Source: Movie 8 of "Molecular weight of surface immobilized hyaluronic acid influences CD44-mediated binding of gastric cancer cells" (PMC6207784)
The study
The authors coat tissue culture polystyrene with a layer of poly-L-lysine and then a crosslinked layer of hyaluronic acid (HA) of one of three molecular weights (6.4, 752 or 1500 kDa). They test how two human gastric cancer cell lines, AGS and MKN45, behave on these surfaces. Both lines were already reported to overexpress CD44, the main cell-surface receptor for HA.

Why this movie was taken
It belongs to the single-cell motility assay, which films both lines on each HA coating and on control surfaces without HA (plain polystyrene and poly-L-lysine). This one shows MKN45 cells on 1500 kDa (1.5 MDa) HA. It is a single greyscale view with no fluorescent marker described; the black side bars are video padding. Methods: live imaging on an inverted microscope, 40X, 37 °C, 5% CO2, one image per minute for 60 min. No clock or scale bar is visible in the supplied frames, and the time since seeding is not stated for this assay.

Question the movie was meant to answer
How do individual MKN45 cells move, if at all, on this surface during the recording?

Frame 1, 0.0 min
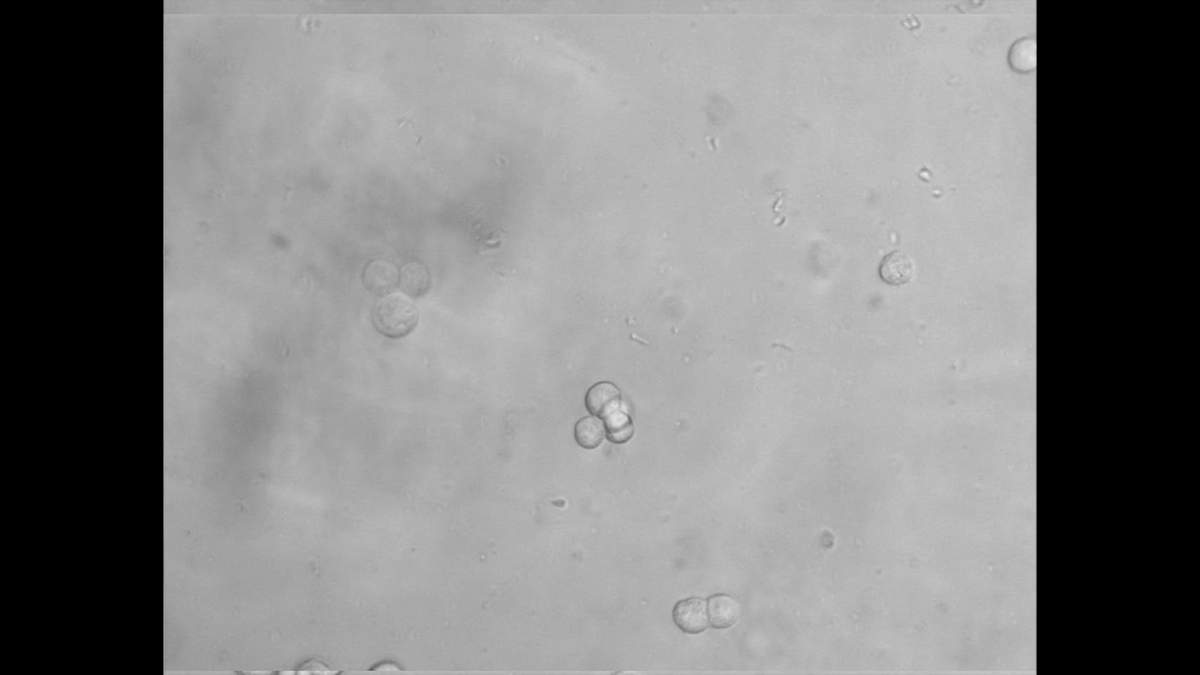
MKN45 cells, a poorly differentiated human gastric cancer line, lie on or just above a surface of very long hyaluronic acid chains crosslinked over poly-L-lysine. To crawl, a cell normally pushes out an actin-driven protrusion, anchors it to the surface and pulls its body forward with myosin. Integrins usually supply that anchorage by gripping matrix proteins, but a hydrated HA layer generally offers them few ligands. The main specific handhold is therefore probably CD44, which binds HA through many weak contacts and can link to cortical actin through ERM proteins. The movie tests whether that grip lets the cells spread and travel, holds them in place, or leaves them loosely resting.

At the start the cells are unspread. Nearly all keep smooth, round outlines with no visible lamellipodium or trailing tail, so cortical tension seems to outweigh any spreading. In ordinary culture MKN45 have been described as loosely adherent but spindle-shaped (PMC2362351), yet newly plated cells are usually round on any surface, so shape alone does not implicate the coating. Most cells touch neighbours, in a faint, out-of-focus trio that may still be suspended, a pair and a compact cluster whose members partly overlap; one granular cell stands alone. The pair's flattened interface suggests cell–cell adhesion or a recent division. A still frame cannot show whether CD44 is engaged or whether any cell is moving.

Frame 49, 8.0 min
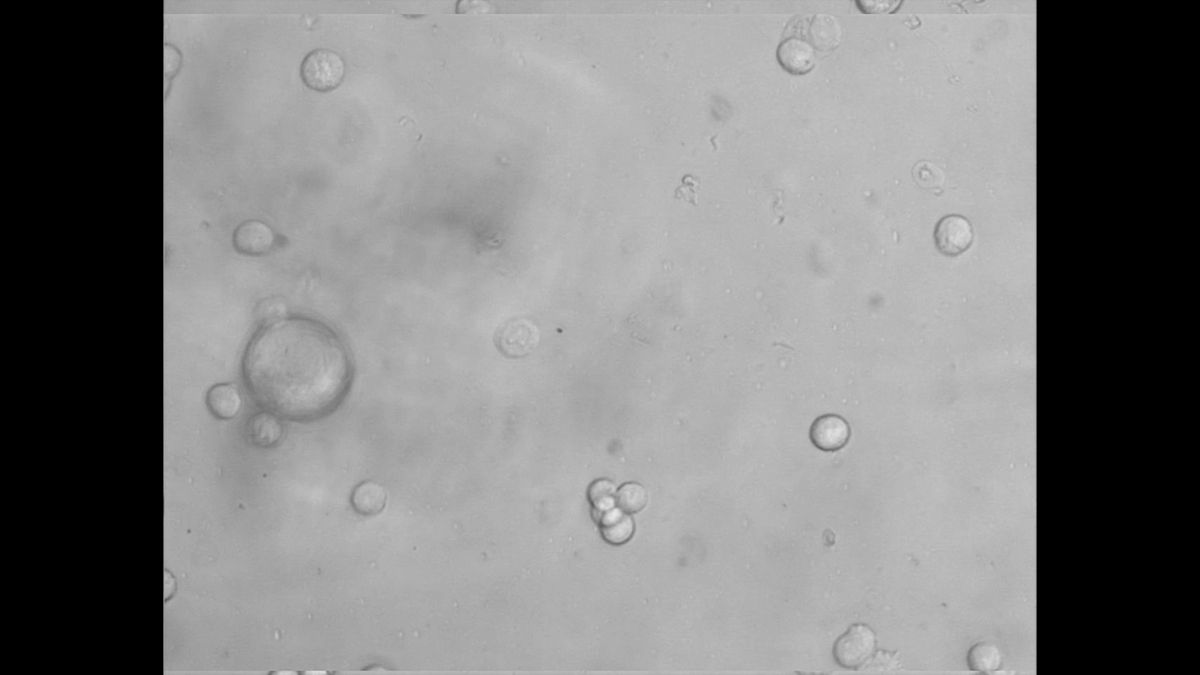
Most MKN45 cells are being carried past rather than crawling. Round cells and small groups sweep across the field in a largely shared direction, the trio at nearly three cell diameters per minute, while marks on the substrate stay put, which rules out stage drift. Crawling epithelial cancer cells are far slower and would normally polarise, and no lamellipodia are visible. Convection or residual flow in the medium probably carries them. The trio travels intact, so its cell–cell contacts outlast any hold on the surface.

Two exceptions stand out. The central cluster drifts, rolls and turns, then nearly stops from about 4 min. A lone round cell appears at 1 min with no cell upstream to account for it, so it probably sank from above; it then brakes and halts by 3–4 min while others keep moving. Landing on the HA and gripping it weakly, perhaps through CD44, could explain this, but so could simple settling into the slower fluid close to the surface. The huge sphere, nearly three cells wide, with cells beside it also drifts through; it may be a swollen cell or a hollow multicellular body, and its identity is uncertain.

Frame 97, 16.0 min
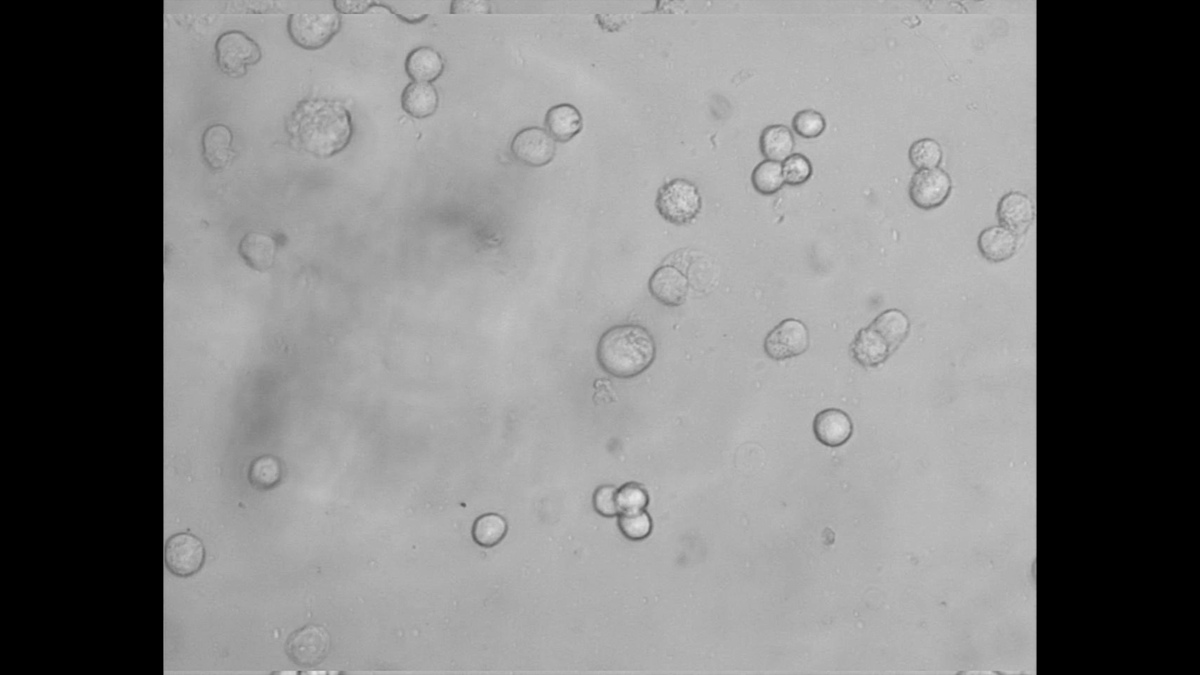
Flow still carries most MKN45 cells, while a few stay held near the HA. From about 12 min a new wave of singles, doublets and small groups enters. The drifting cells then lose their leftward component together and turn slightly the other way by 16 min, with no common change in speed; the fastest cover about one and a half cell diameters per minute and others half that. Such a shared turn fits a shift in the medium's flow, not independent crawling.

The lone round cell stays put, and a granular cell that had been drifting slows and stops by about 11 min, while a doublet later turns as it passes nearby. Another round cell appears left of the central cluster at 15 min, with no cell upstream a minute earlier, so it too probably sank from suspension. Landing and slowing could let CD44–HA bonds accumulate, though slower fluid at the surface or nonspecific sticking could do the same. None of these cells spreads, so contact has not visibly triggered protrusion.

The central cluster keeps its place but re-packs, most clearly after about 13 min; its upper cells probably roll over those below, pushed by flow or by shifting cell–cell contacts. Some passing cells have rough, bleb-like surfaces, possibly from stress or death.

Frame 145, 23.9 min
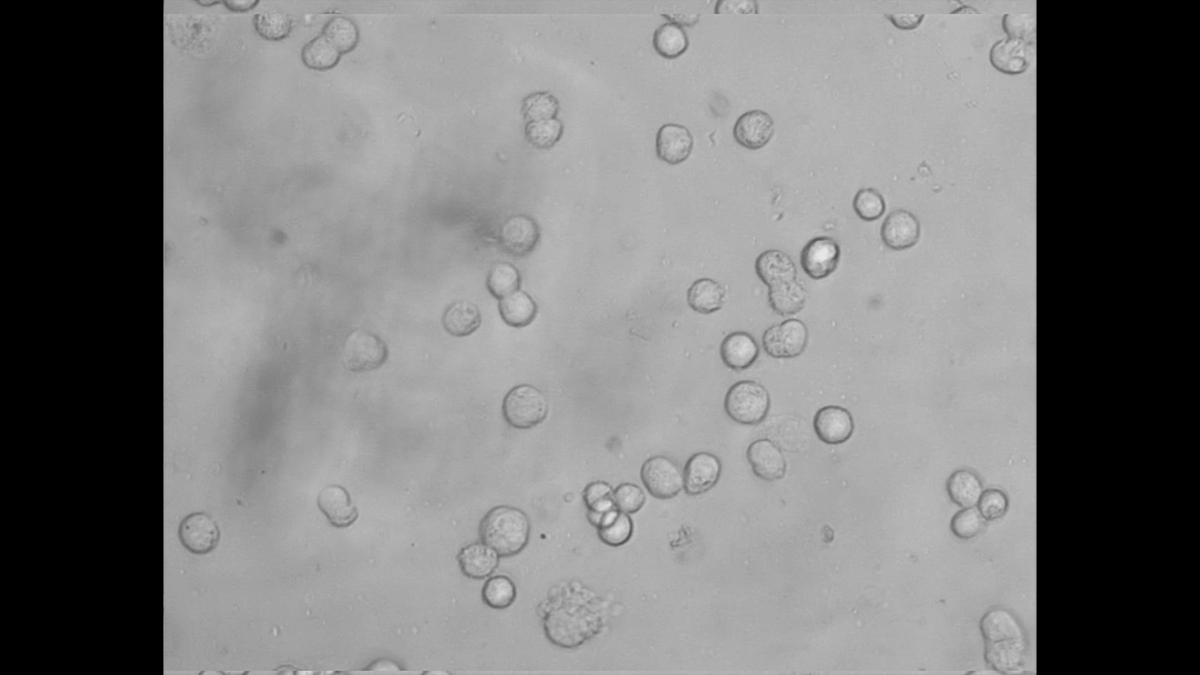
The medium's flow still moves most MKN45 cells, but more are now being captured near the HA. Drift is steady at a little over one cell diameter per minute, without a surge, so the arrests are not explained by a general slackening. The spiky cell that had been drifting makes its last large move by 20 min and then barely shifts. A small cell leaves the trio it was following and halts by 20 min, while the trio keeps going.

Two more round cells appear at 19 and 20 min with none upstream, so they probably sink in from above. One is already beside the granular cell and soon rests there; the other, bright-centred, slides on and slows almost to a halt by 23 min. The cell that landed at 15 min also creeps over a cell diameter before settling. The granular cell and the first lone cell stay put. Settling therefore delivers cells to the surface, and neighbours at different heights would move differently; individual contacts, perhaps clusters of CD44–HA bonds, may then stop them.

The spiky cell's fringe looks less prominent after it stops, perhaps from microvillar or bleb retraction, or just a focus change. None of the arrested cells spreads or polarises. The central cluster's fourth cell, hidden at 16 min, is visible again as members slide over one another, but the cluster stays anchored.

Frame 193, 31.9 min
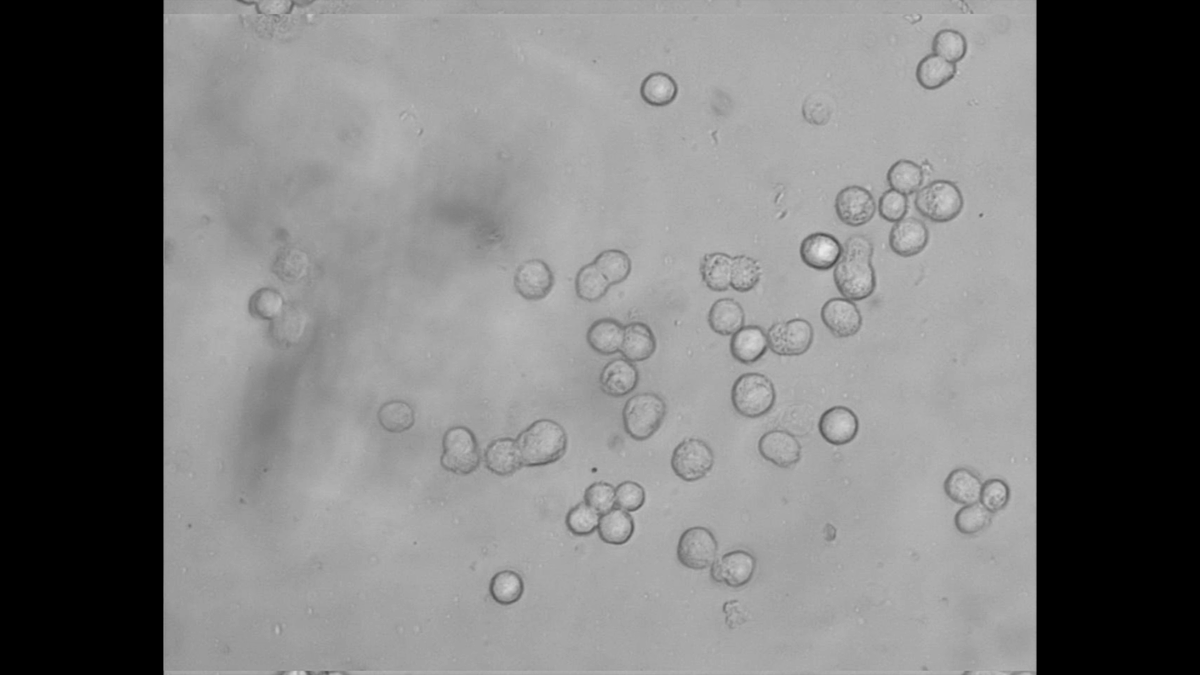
MKN45 cells are still transported mainly by the medium, but now they also gather into groups. Drifters first head down the field, then their paths turn sideways between about 26 and 28 min, and some in the lower left even reverse. Changing, uneven flow explains this better than coordinated crawling. Cells accumulate beside slow or held neighbours on the right, and a single cell meets a doublet at 29 min and stays touching it as the doublet pivots. Cell–cell adhesion could stabilise these encounters, though converging flow could also pack cells together.

Retention differs sharply between touching neighbours: a large cell and its rough-surfaced partner, nearly still until about 28 min, move off together, while the round cell that landed at 15 min, right beside them, stays. The bright-centred cell that landed at 19 min also holds from now on. A pair near the central cluster stops by about 28 min while nearby debris keeps drifting, consistent with weak contacts that some cells break and others keep, perhaps CD44–HA.

The anchored cluster unfolds from overlapping cells into a flatter tetrad, probably because a cell slides off its neighbour. No cell visibly spreads or extends a lamellipodium.

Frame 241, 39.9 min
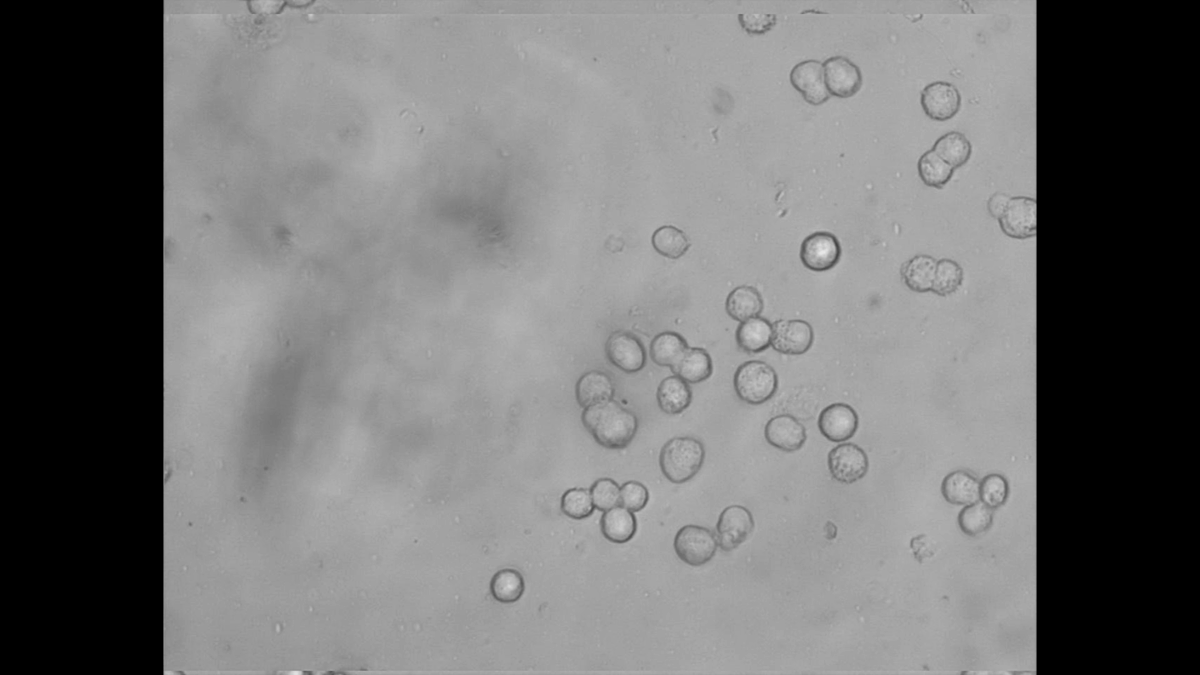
The medium's flow has turned again, now carrying MKN45 cells rightward and upward and clearing many from the field. Upper cells move fastest, up to about two cell diameters per minute, and drift picks up again from about 37 to 40 min after a slower spell. All three lone round cells, including the bright-centred one that landed at 19 min, and the granular cell's group hold nearly still throughout.

Retention operates cell by cell. A large lobed cell touches the bright-centred cell from about 32 to 35 min, then is swept off, so their contact yields while the bright cell's hold persists. A rough-surfaced doublet passes close beneath the same cell without stopping, whereas a large body and its attached neighbour halt from about 36 min and barely move as the flow quickens.

Partly held groups swing on their contacts: one cell pivots upward around its nearly stationary partner, and the tetrad opens as its left cell separates from the lowest one. Flow probably pushes them around a few tethering points, CD44–HA or nonspecific. No cell visibly spreads or forms a lamellipodium, so still no sign of active crawling.

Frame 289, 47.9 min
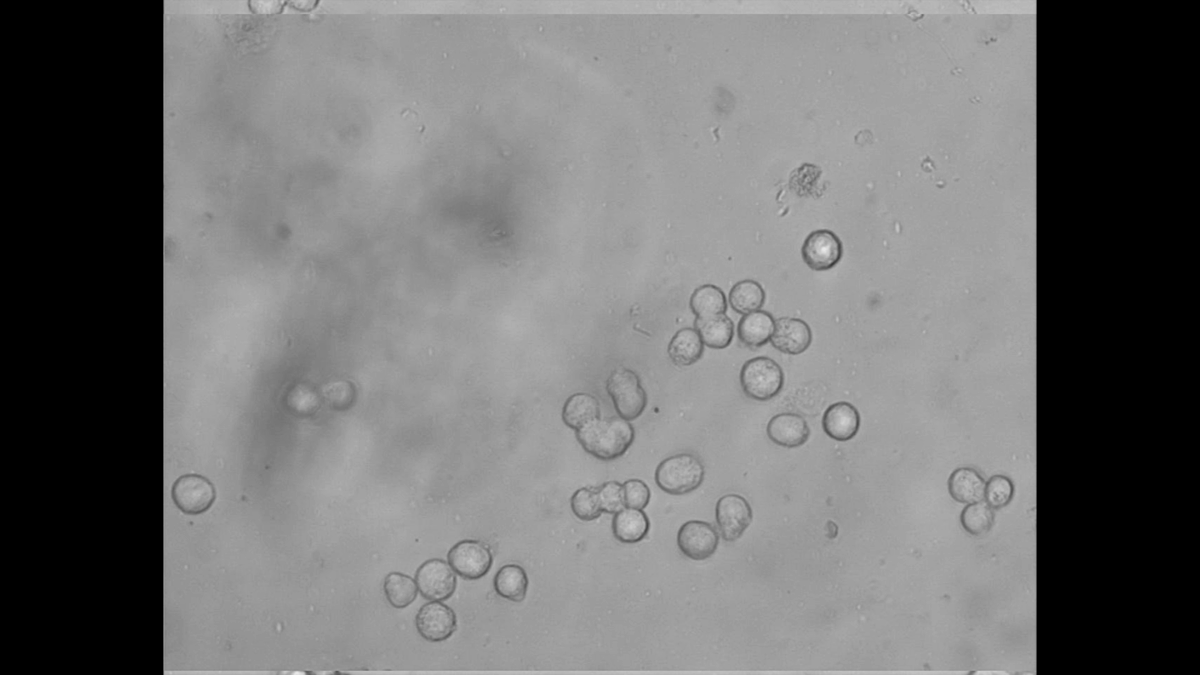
The medium's flow still carries free MKN45 cells rightward and upward, but it weakens sharply near the end. A ragged body, probably a dead-cell remnant, slows from about two cell diameters per minute at 42–45 min to half a diameter by 48 min, and a doublet entering on the left slows with it. Living cells and debris losing speed together, without crawling, support passive transport. A four-cell group also enters at the lower left, travelling as a unit. The held round cells barely shift, even as a drifter passes close above the bright-centred one without being caught.

Near the surface, a doublet and granular cell creep up against the first granular cell's anchored group, then pivot together between 46 and 48 min. Partial tethering or cell–cell adhesion could slow them here. The tetrad re-packs rather than reversing: its left cell stays apart from the lowest one while its upper members press into an overlapping row, so these contacts still let cells slide.

An oval cell develops a waist and becomes two-lobed; this could be early cytokinesis or an overlapping pair rolling into view. The held round cell nearest the arriving group gains a small bulge by 46–47 min, probably a bleb or a tilt. Neither shows a lamellipodium or directed crawling.

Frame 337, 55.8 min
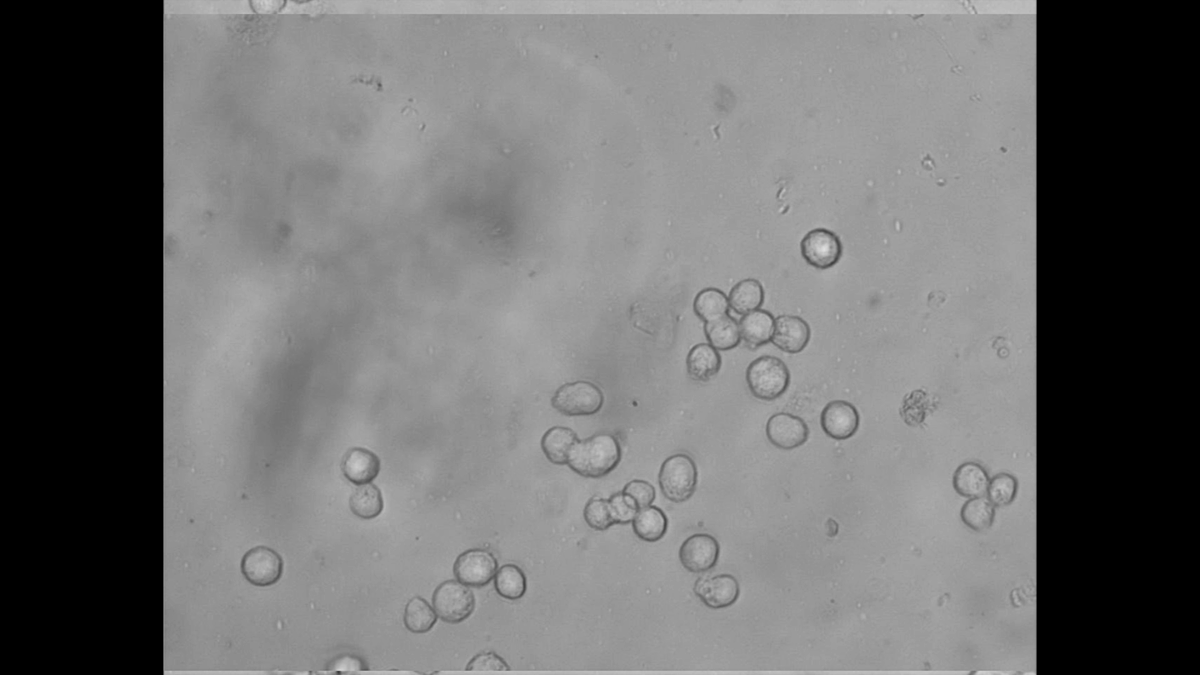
The medium's flow has turned downward after nearly stalling. Free MKN45 cells creep right and up ever more slowly until about 51 min, then a left-hand single cell and a doublet turn down; the dead-cell remnant has begun to turn a minute or so earlier. The remnant passes the bright-centred round cell, which stays put, so inert debris and cells share the transport. The doublet rotates and sharpens into focus, probably sinking toward the HA, and its cell–cell contact holds.

The reversal also tests the tethers. A granular cell swings beneath its nearly stationary partner, while a large oval cell beside the tetrad rotates in place. The arriving four-cell group joins the held, bulged cell at about 49 min; its far end then swings downward and its lowest cell detaches by 55 min. The held neighbour may be acting as an anchor through cell–cell adhesion, which yields selectively under drag.

The two-lobed cell's waist softens as it turns, which weakens the cytokinesis reading. No cell spreads or polarises, so retention, perhaps via CD44–HA or nonspecific sticking, still produces no visible crawling.

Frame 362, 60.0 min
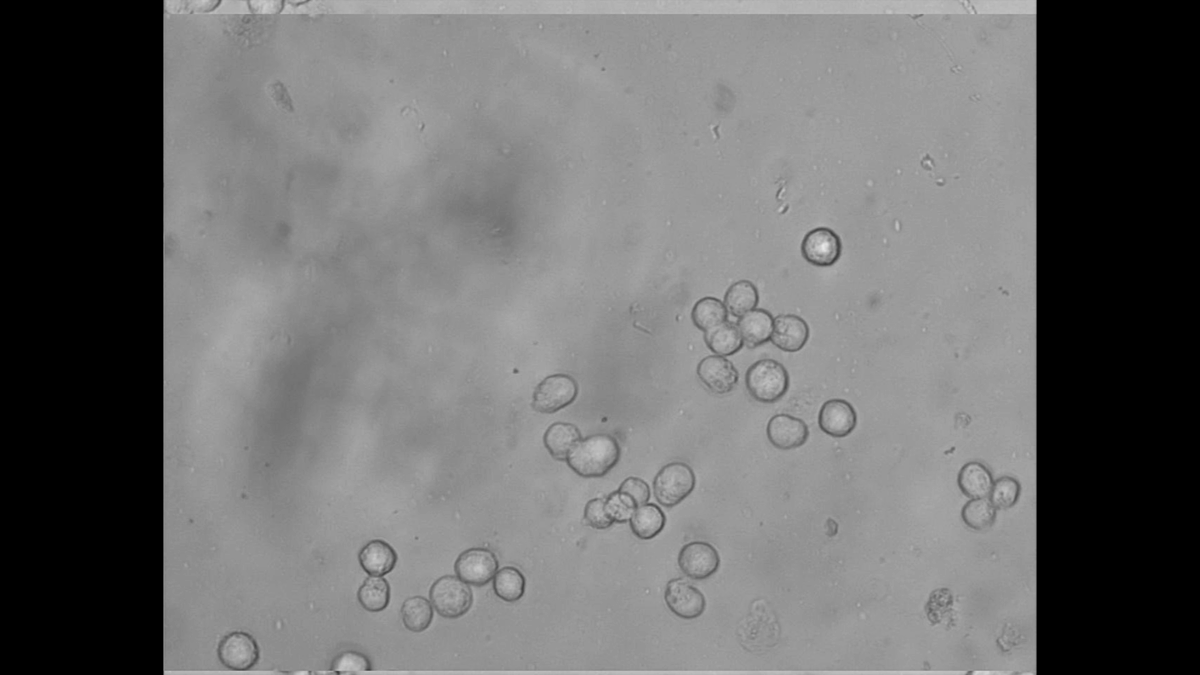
The medium's flow is still downward and still carries the unattached material, so the hour ends without visible crawling by MKN45. The single cell and doublet on the left drift right, then left, as they descend; the dead-cell remnant falls about twice as far, and a pale cell ghost follows a broadly similar route. Speed therefore doesn't depend on being alive, and probably reflects height above the surface or uneven flow.

The lone round cells, right-hand trio and lower-left chain of four barely move, even as the doublet descends near the chain. Beneath its slower partner, the granular cell swings farther to the left, as if hinged. The oval cell that had been two-lobed shifts left while turning and now has a single outline, and a granular cell hanging below the right-hand granular group rolls toward a neighbour, so some holds remain loose.

No cell spreads or polarises, and the lone round cells end the hour with the same outline radius they had on arrival. On 1500 kDa HA, these cells are drifting or weakly held; without a CD44-blocking test, this movie cannot assign the retention to CD44–HA, nonspecific sticking or settling, nor exclude very slow active movement.

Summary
MKN45 cells stay round on 1500 kDa HA, with free cells carried by the medium and others held near the surface. Many enter between 0 and 16 min and move together while substrate marks stay almost fixed, which points to flow, at roughly one to three cell diameters per minute. Their shared course turns sideways at about 26–28 min, then right and up, nearly stalls by 50 min and turns downward from about 51 min. A dead-cell remnant follows similar routes, so this travel does not need living motility.

Meanwhile cells are retained one by one. The central cluster nearly stops from about 4 min, then re-packs. Three lone round cells hold to the end, from about 4, 22 and 24 min, shifting only about a quarter of a cell diameter or less beyond the substrate marks. All three first appear without a neighbour upstream, so they probably sank from suspension and then braked. Other holds yield, and groups pivot on their contacts. Weak CD44–HA bonds may contribute, but settling or nonspecific sticking could act too. No cell visibly spreads or polarises.

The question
The movie answers this largely. Most large displacements of MKN45 cells are passive: singles, groups and debris share direction, speed changes and turns, especially at 8–16, 26–40 and 48–56 min. Retained cells stay nearly in place, rotate, pivot or roll. None shows a lamellipodium or sustained independent travel, and the lone held cells' outlines do not widen. Flow hides slow crawling in free cells, and an hour of unlabelled imaging cannot exclude it in held ones; tracked speeds would mostly measure flow. The companion movies also show mostly round MKN45 on poly-L-lysine, plain polystyrene, 6.4 and 752 kDa HA, with drifting or newly arriving cells, so neither feature is specific to long HA. Here only about a quarter of detected cells stayed put per minute in the first ten minutes, against most in the last ten; on 6.4 kDa HA and poly-L-lysine most already held at the start. That could mean slower capture on long HA, or simply stronger flow in this dish.

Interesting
First, some cells resist currents that move their neighbours, yet stay round. HA may support tethering without the signals for spreading, but cells on surfaces without HA are held and mostly round too. I am confident of the unequal retention, not its cause. CD44 blockade or knockdown, hyaluronidase and calibrated shear would test it, with CD44 staining of held and released cells and height measurement to separate settling.

Second, cell–cell contacts often outlast surface contacts and work like hinges: the cluster opens and then re-packs in a new arrangement, and cells swing around slower partners by 55.8–60 min. HA bridging CD44 on adjacent cells could do this. Cadherins are a weaker candidate, since MKN45 showed no calcium-dependent aggregation in one study (PMC2362351). I am fairly sure of the pivoting, unsure of the molecules. Calcium chelation, cadherin blockade and hyaluronidase would separate them.

Third, rough or blebbing cells, a pale ghost and a ragged remnant appear among smooth cells. Some cells may be dying, perhaps from poor anchorage, or were damaged before seeding. Similar rough cells appear in the AGS movie on the same HA. My confidence is low. Annexin V and propidium iodide imaging, compared across coatings and with the starting suspension, would tell.

